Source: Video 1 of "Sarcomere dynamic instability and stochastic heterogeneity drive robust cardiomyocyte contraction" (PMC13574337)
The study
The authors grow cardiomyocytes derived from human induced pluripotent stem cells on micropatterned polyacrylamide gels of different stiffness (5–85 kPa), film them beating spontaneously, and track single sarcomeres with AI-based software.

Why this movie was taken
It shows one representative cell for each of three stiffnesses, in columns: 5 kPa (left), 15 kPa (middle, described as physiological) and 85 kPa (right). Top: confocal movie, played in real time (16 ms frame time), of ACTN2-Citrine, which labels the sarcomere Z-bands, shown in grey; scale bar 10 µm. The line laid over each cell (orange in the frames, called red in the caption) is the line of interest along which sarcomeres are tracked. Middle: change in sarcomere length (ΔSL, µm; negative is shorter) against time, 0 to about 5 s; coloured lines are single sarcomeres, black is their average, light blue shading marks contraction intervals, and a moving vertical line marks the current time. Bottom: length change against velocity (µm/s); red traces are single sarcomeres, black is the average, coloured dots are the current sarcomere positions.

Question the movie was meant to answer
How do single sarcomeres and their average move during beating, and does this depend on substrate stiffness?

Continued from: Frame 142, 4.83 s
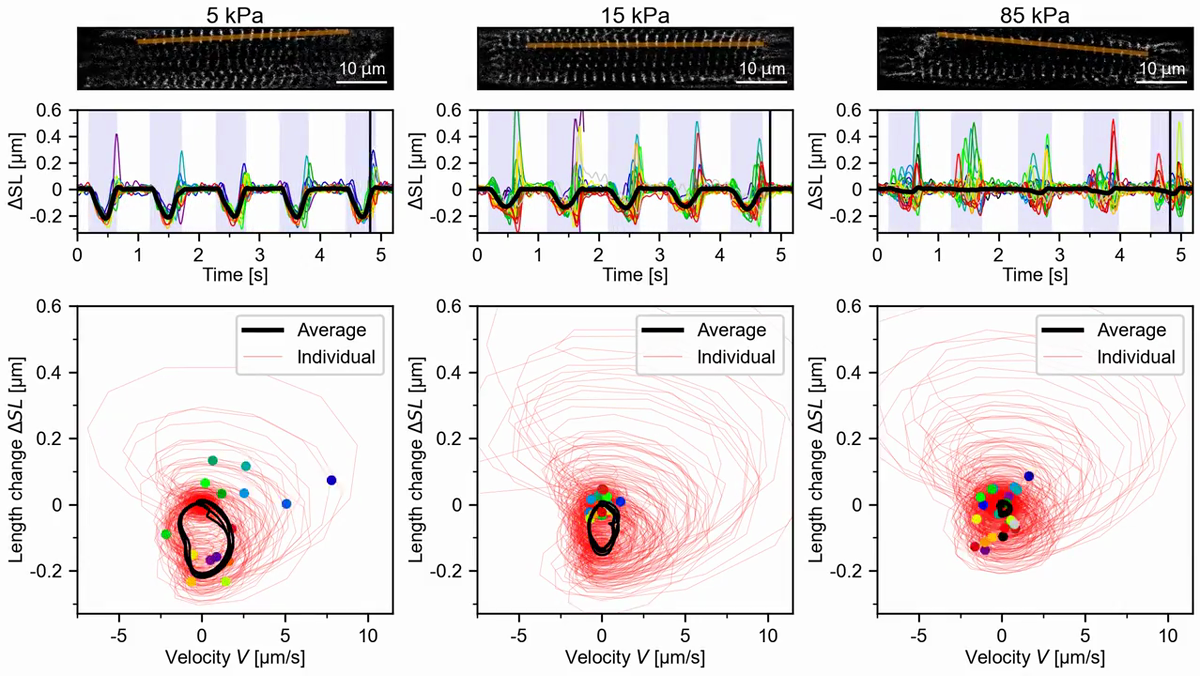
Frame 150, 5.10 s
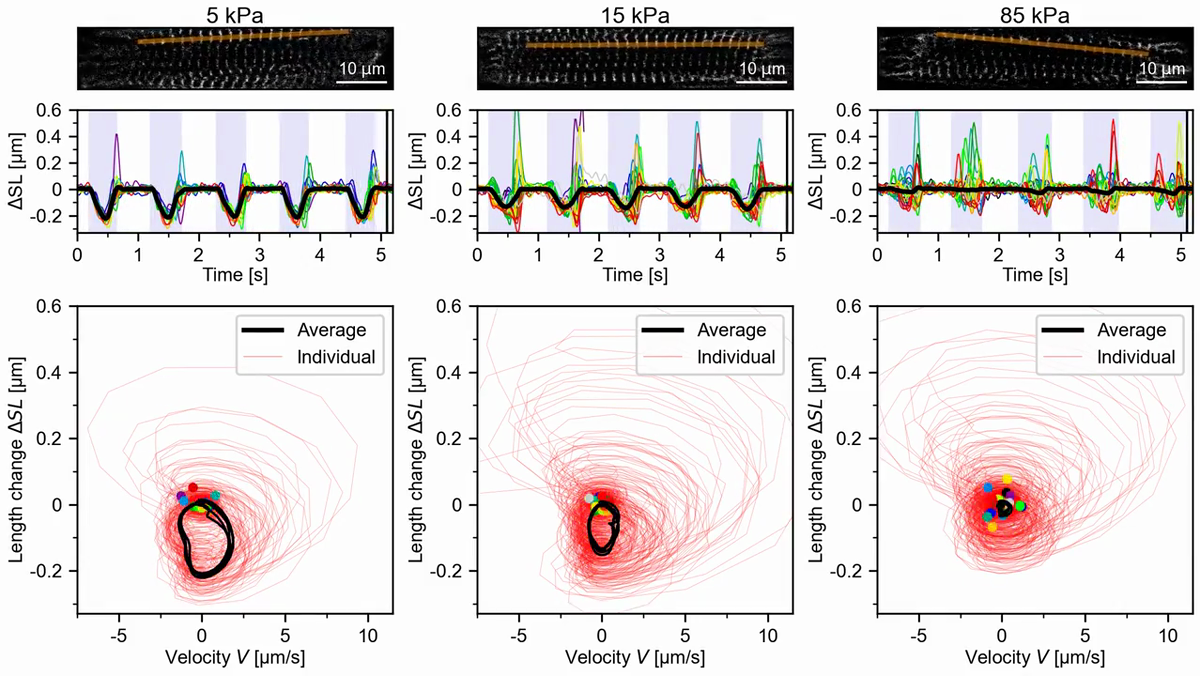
The 85 kPa chain again ends its contraction with sudden yields, then resets within about 0.1 s. Sarcomeres 0.1–0.16 µm short at 4.86 s cross beyond rest, reaching about 0.2 µm by 4.96 s. The largest yielder, however, was less than 0.1 µm short before it lengthens at 10 µm/s to about 0.5 µm, so deep shortening is not required. Several neighbours meanwhile sink to 0.15–0.2 µm short, and the average hardly moves. A further sarcomere yields at over 5 µm/s before all lie within about 0.08 µm of rest by the end. The Z-bands of the largest yielder part and close again, and by 5.03 s it is down to about 0.1 µm, so this stretch is real and reversible.

On 5 kPa the sarcomere that yielded most in beat 3 does so again, peaking near 0.3 µm at 4.86 s. Two of the holdouts then overshoot: one goes from 0.23 µm short at 4.83 s to 0.13 µm beyond rest at 4.93 s, as earlier yielders recoil. Probably recoiling neighbours pull them out as their cross-bridges detach. This chain rests by 5.00 s; 15 kPa stays in diastole.

Across five beats, stiffness mainly suppressed shared shortening, not single-sarcomere motion: force generation persists but becomes internal exchange, fully reversible each beat.

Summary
Z-bands join sarcomeres in series, so each sarcomere's length depends on its own myosin, its neighbours' pull and the resistance of the gel. Calcium presumably activates each beat, but it was not imaged. Each cell made five beats, about one per second, starting nearly together at 0.2 s and later drifting apart.

On 5 kPa, sarcomeres shortened largely together by 0.2–0.29 µm (1.47, 2.57 and 3.63 s). Overstretch came during relaxation, usually in one or a few sarcomeres.

On 15 kPa, sarcomeres started in turn, with the same mid-chain group lagging in every beat. They then yielded in cascades as the average re-lengthened, while some still shortened (2.50–2.60, 3.56–3.66 s), at up to about 11 µm/s.

On 85 kPa, shortening and stretching opposed each other from near onset. Stretches reached about 0.5 µm in several beats (1.60, 3.87, 4.96 s) and passed 0.6 µm at 0.65 s, while the average barely moved.

Probably cross-bridges ruptured under load, and titin with reattaching myosin restored length. All chains returned near rest between beats, including by 5.10 s.

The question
The movie answers clearly for these three cells, but only partly for stiffness in general, because it shows one cell per stiffness. Average shortening fell from about 0.2 µm at 5 kPa to 0.14 µm at 15 kPa and a few hundredths at 85 kPa. Individual sarcomeres stayed active: on 85 kPa they still shortened by up to 0.2 µm, balanced by stretched neighbours, and the Z-bands themselves show these displacements. Stiffness therefore went with lost coordination and more internal exchange rather than with stillness. The frames at 1.54 and 3.87 s show this opposition best, 0.62–0.65 s holds the largest single stretch on 85 kPa, and 0.00 and 5.10 s show shared rest. The mechanism, force and calcium remain unmeasured.

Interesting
1. The order of starting and the choice of yielder behave differently. On 15 kPa the same mid-chain sarcomeres were stretched at every onset (beat-to-beat correlation about 0.9 in the tracked lengths, 0.5 from the Z-bands directly), but on 85 kPa no onset pattern repeated, and peak stretch hardly repeated on any gel. On 5 kPa the main yielder changed from beat to beat, although two sarcomeres led twice. Fixed differences may set who starts late, and chance rupture who fails. Moderately sure from five beats; constant offsets in rest length could inflate the onset correlation. Test: follow identified sarcomeres over hundreds of beats and compare repeatability within and between sarcomeres.

2. Some of the shortest sarcomeres later fail most violently (85 kPa, 3.77–3.87 s; 15 kPa, 4.52–4.55 s), as expected if force falls at short length. But large 85 kPa yields also began near rest (0.55–0.65 s) or less than 0.1 µm short (4.89–4.96 s), so this is not required. In the authors' companion simulation, the force resisting lengthening falls as lengthening speeds up, and similar sudden stretches appear. Test: relate prior shortening to yielding across many cells, with faster imaging and calcium recording, and vary cross-bridge kinetics with mavacamten or omecamtiv.

3. Stretches of 0.5 µm or more reverse within about 0.1 s, and some sarcomeres seem to shorten again within the same beat (15 kPa, 3.56–3.66 s). Titin recoil plus myosin reattachment could protect the chain. Reversal is fairly certain, its cause is not. Test: alter titin stiffness, or add a myosin inhibitor mid-beat by photorelease, and check whether long-term beating damages sarcomeres.

